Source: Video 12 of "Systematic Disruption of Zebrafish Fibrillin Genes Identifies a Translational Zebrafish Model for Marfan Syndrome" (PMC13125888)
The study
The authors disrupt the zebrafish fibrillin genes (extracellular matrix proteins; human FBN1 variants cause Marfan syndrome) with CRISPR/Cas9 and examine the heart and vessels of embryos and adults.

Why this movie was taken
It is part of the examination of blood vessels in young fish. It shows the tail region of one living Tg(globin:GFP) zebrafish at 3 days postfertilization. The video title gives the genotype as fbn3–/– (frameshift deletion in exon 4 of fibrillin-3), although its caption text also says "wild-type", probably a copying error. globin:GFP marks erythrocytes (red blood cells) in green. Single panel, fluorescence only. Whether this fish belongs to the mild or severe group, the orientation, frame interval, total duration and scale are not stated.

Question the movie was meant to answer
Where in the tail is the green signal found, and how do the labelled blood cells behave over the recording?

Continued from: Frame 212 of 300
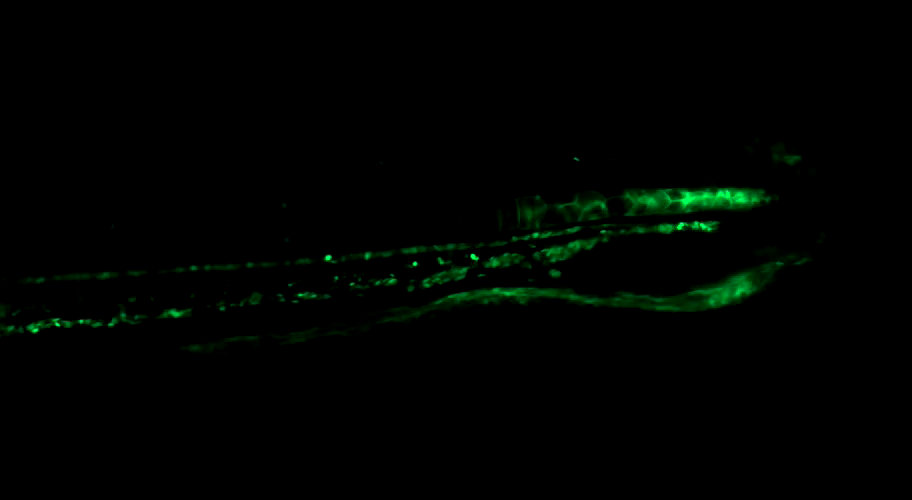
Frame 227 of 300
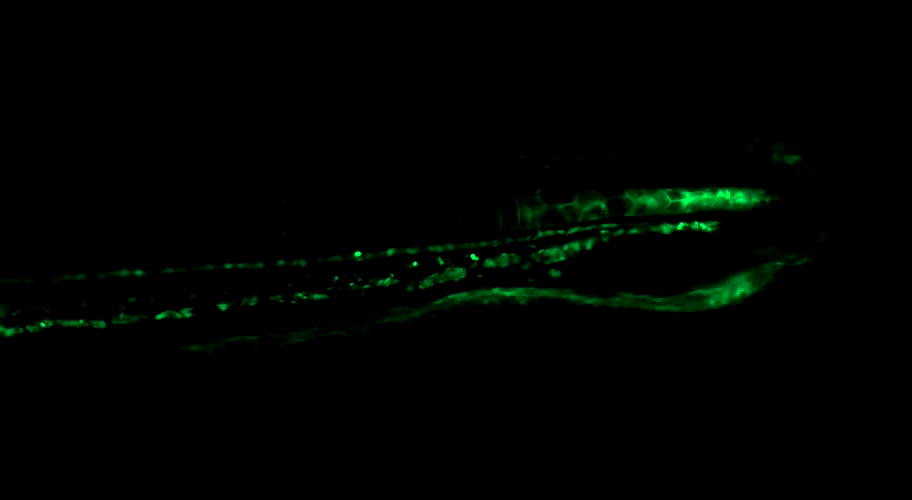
The heart takes the artery through the end of one push, a lull and the start of the next: the very bright erythrocyte slows to a little over half its opening pace without stopping, then recovers to about that pace, while cells near the trunk surge well past theirs. It also gains on the dim companion beneath it and on the next cell ahead. The companion's changing position now makes two overlapping cells much likelier than one turning disc, and the earlier picture of a file moving as one rigid column was too strict. Cells near the wall probably travel slower than those in the central stream.

The intersegmental vein keeps draining: its rounder cell descends to the artery's dorsal edge, where it merges with arterial signal. At the used branch point, a faint cell climbs on. The cell in the probable dorsal longitudinal vessel fades with little further advance.

Venous blood keeps reshaping within fixed windows, and one clump splits, while the small held cell and the very bright cells between the vessels stay put.

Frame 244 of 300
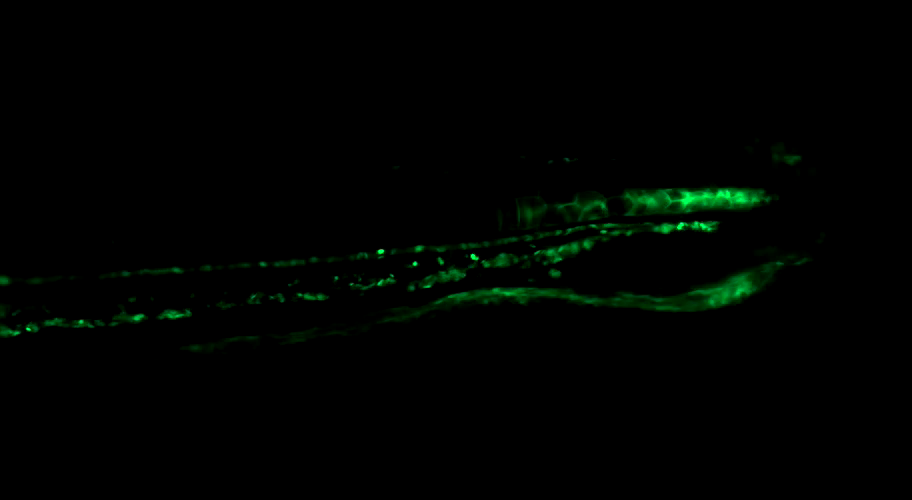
The heart takes the tail through one full lull and into the next push. The very bright arterial erythrocyte slows to under half its opening pace without reversing, then regains it, while cells nearer the trunk surge past theirs and fresh cells arrive.

Near the trunk, the vein gives a good test of the fixed-window idea. A bright cell appears on the headward side of a dark gap and drifts steadily headward, while the neighbouring clump keeps its borders but changes inside. This favours a continuous stream shaded by overlying tissue over lodged cells. Behind it, a bright group dims and breaks up at the next gap, leaving a sparse stretch, probably as cells pass out of view. Venous cells cover about a third of the arterial distance.

The return limb completes another crossing: the rounder cell that merged with arterial signal emerges from the artery's ventral edge and descends to a fixed labelled spot just dorsal to the vein, where it is no longer separable, while the next cell reaches the artery's dorsal edge. A faint cell also leaves the trunkward artery and climbs dorsally, mostly during the late push. The small held cell and distal cluster remain fixed.

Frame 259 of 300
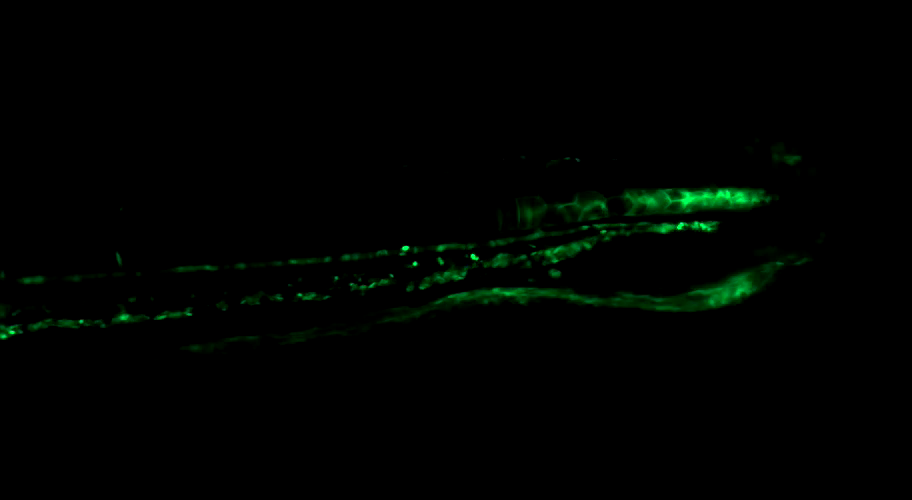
The artery keeps feeding the dorsal branches one cell at a time. At the used branch point, a faint erythrocyte is already climbing when a brighter one reaches the artery's dorsal edge, lingers, then turns, stretches along the branch and follows it. At the trunk edge, a small cell separates from the dorsal side of an arterial group and moves dorsally, reusing a likely intersegmental vessel. Elongation at the turn probably reflects a flexible disc entering a narrow mouth. In the probable intersegmental vein, the next cell emerges below the artery and descends toward the vein.

Near the trunk, arterial cells slow, then roughly triple their pace late with the next heartbeat. The very bright cell farther distally slows and surges at the same time, but its pace only about doubles and it covers less ground, as expected if the pulse weakens along the tail.

Venous cells drift headward about 40% as far as the nearby arterial cells, passing the held cell. Close to the trunk edge, a clump's leading border moves with them, so that sparse stretch belongs to the stream; the fixed-window explanation does not cover every gap.

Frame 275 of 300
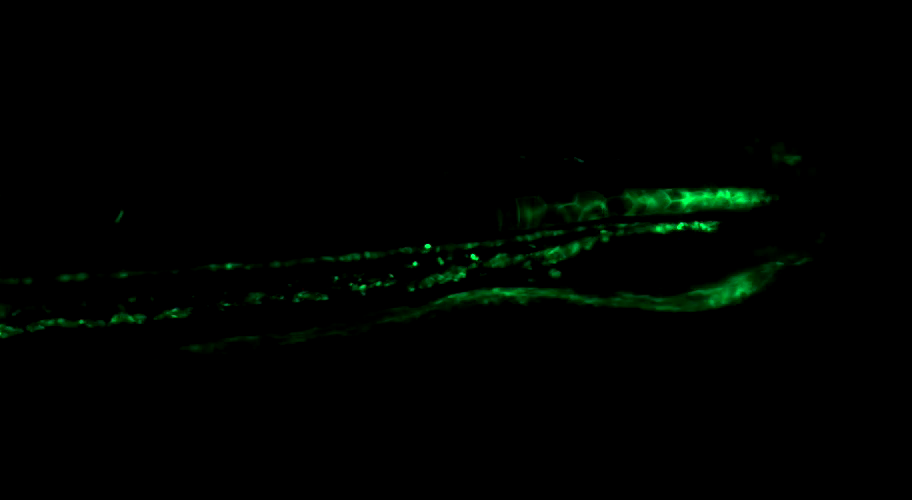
The erythrocyte that last entered the used branch point now traces that vessel's course. It climbs with a slight headward lean, then swings tailward as it rises, bending as an intersegmental artery should if it follows the chevron-shaped boundary between muscle blocks. It keeps climbing through an arterial lull, slowing gradually, so the pulse seems weaker there than at the branch mouth.

Near the trunk, arterial cells slow to under half their opening pace, then accelerate about fourfold as a fresh group enters. The very bright cell also slows and recovers, but less sharply, consistent with a pulse that softens along the tail.

A faint cell appears just ventral to the artery and descends toward the vein along the draining branch already used near the trunk, though its entry is not seen.

A bright venous cell drifts headward and leaves the field, while the clump border behind it reaches the gap's edge and then holds there, as does the small held cell. This revives the fixed-window reading for that gap, which I had assigned to the stream.

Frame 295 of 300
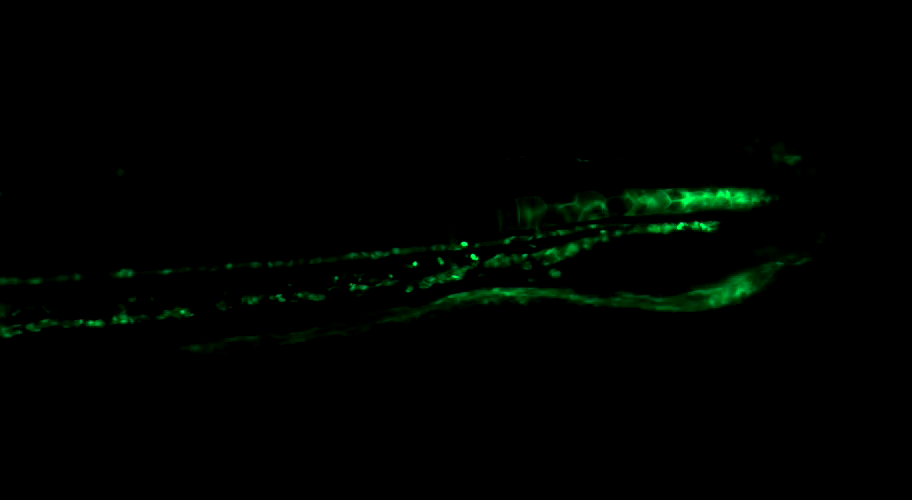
The heart drives another fast-slow-fast cycle, and both ends of the visible artery respond almost together. Erythrocytes near the trunk fall to under half speed, then surge to more than three times that lull, and the trailing cell of a pair closes on its leader. The very bright cell farther distally shows a similar lull but only slightly more than doubles its pace, and it travels only about 70% as far. This supports a pulse that softens along the tail while arriving nearly simultaneously; a compliant arterial wall and flow lost to side branches could both contribute, and neither is measured here.

The erythrocyte in the used branch straightens and climbs on fairly evenly through the lull, then rounds up and fades dorsally, probably as it turns or leaves focus. Venous cells drift headward past the held cell, while the dark gaps and distal cluster persist.

Blood therefore still completes the caudal loop and perfuses dorsal branches in this fish. Without a matched wild-type comparison, a subtler effect of fbn3 loss cannot be excluded.

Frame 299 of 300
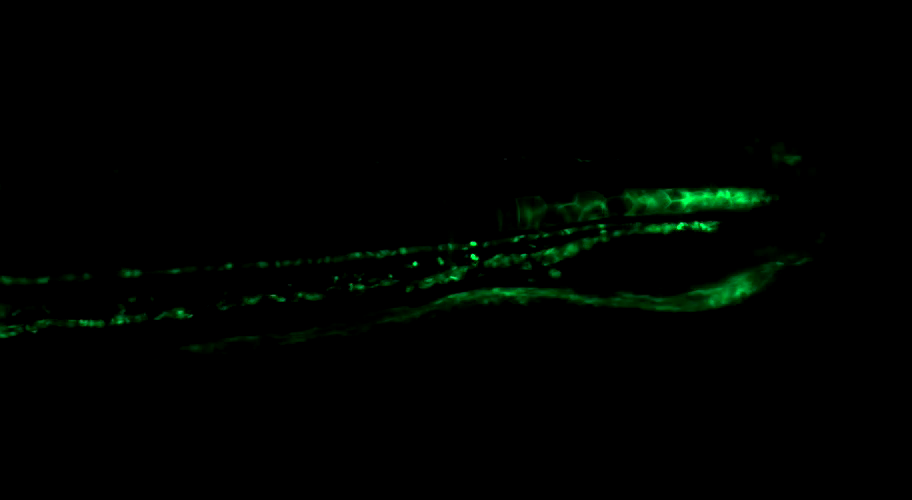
The heart leaves the tail in the slow phase of a beat as the recording ends. The very bright arterial erythrocyte creeps tailward in small, nearly even steps, and the cells near the trunk advance about as far, with no surge or reversal. Their near-matching travel suggests that pulse timing and flow are similar at both ends of the visible artery during this lull, although so short an interval cannot settle how much blood the side branches divert.

The travelling cell is now level with a very bright cell between the artery and vein, which has not moved. Their similar brightness and opposite behaviour show that signal intensity does not predict mobility. The fixed cell is more likely lodged, or resident in the blood-forming tissue.

Venous cells near the trunk drift headward only slightly, and the dark gaps persist. A faint spot far dorsal to the artery dims without a traceable path, perhaps an erythrocyte leaving focus in the dorsal longitudinal vessel.

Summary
The heart pushes globin:GFP erythrocytes tailward through the caudal artery, and the caudal vein returns them headward. This two-way flow is clear by frame 14 and persists to frame 299. Arterial cells surge and slow in a regular rhythm, about one beat every 16 frames, without visible reversal. Every third frame repeats the one before, so single-frame stalls are not flow. The pulse arrives almost together along the artery but softens: peak speed is about 3.5 times the trough near the trunk and about twice it toward the tail tip. Venous cells near the trunk move more evenly, lag the arterial peak by roughly a third of a beat, and cover about 30–50% of the arterial distance. A model of the zebrafish trunk likewise gives weaker pulsation in the caudal vein than in the artery (PMC10721208). One dorsal branch admits erythrocytes singly throughout (frames 1–295), other branches also carry cells dorsally, and those in the most distal one turn into a probable dorsal longitudinal vessel (from about frame 119). Cells also descend past the artery along intersegmental veins; one merges with the venous plexus (frames 103–124). Some venous gaps are probably fixed shading over a moving stream; others are real sparse stretches. A few labelled cells, the distal cluster, the notochord-like cells and the ventral band stay in place throughout.

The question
The movie answers this clearly for the main vessels and partly for the rest. Moving signal lies in the caudal artery, caudal vein, and intersegmental and dorsal branches; erythrocytes travel tailward in pulses, return headward more steadily, enter branches singly (frames 20, 148, 197 and 259–275) and drain ventrally (frames 103–124 and 197–257). Stationary signal lies between the vessels, near the tail tip, in probable notochord and along the ventral band (frames 1 and 299), and is not all blood. Cell-by-cell passage through the artery-to-vein turn is not resolved. Absolute speed and heart rate cannot be given without a time scale, and without a confirmed genotype and matched wild type, no fbn3 effect can be judged.

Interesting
1. Flow slows with distance along the tail. The very bright arterial cell ends at a little over half its initial pace (frames 82–148 against 227–299). This is mainly position: the distal artery is slower throughout, while flow at fixed sites falls only about 5–15% over the recording. Venous blood near the tail tip creeps about five times slower than near the trunk. Side branches, vessel width and wall compliance could all contribute. The slowing is certain, the cause is not; timed velocity maps with an endothelial reporter would separate them.

2. Very bright cells between artery and vein never move while blood passes. They may be lodged erythrocytes or residents of the blood-forming tissue. Another, dimmer cell there stays still until about frame 70, then creeps ventrally and fades, so being held need not be permanent. The immobility is certain, the identities are not. Endothelial, macrophage and progenitor markers, with longer imaging, could identify them.

3. Non-circulating signal fills probable notochord cells and the ventral band. Off-target reporter expression or autofluorescence could explain it; a fibrillin link would be speculation. I am confident it is not flowing blood. Compare non-transgenic siblings, wild-type transgenic siblings and gfp transcript staining.

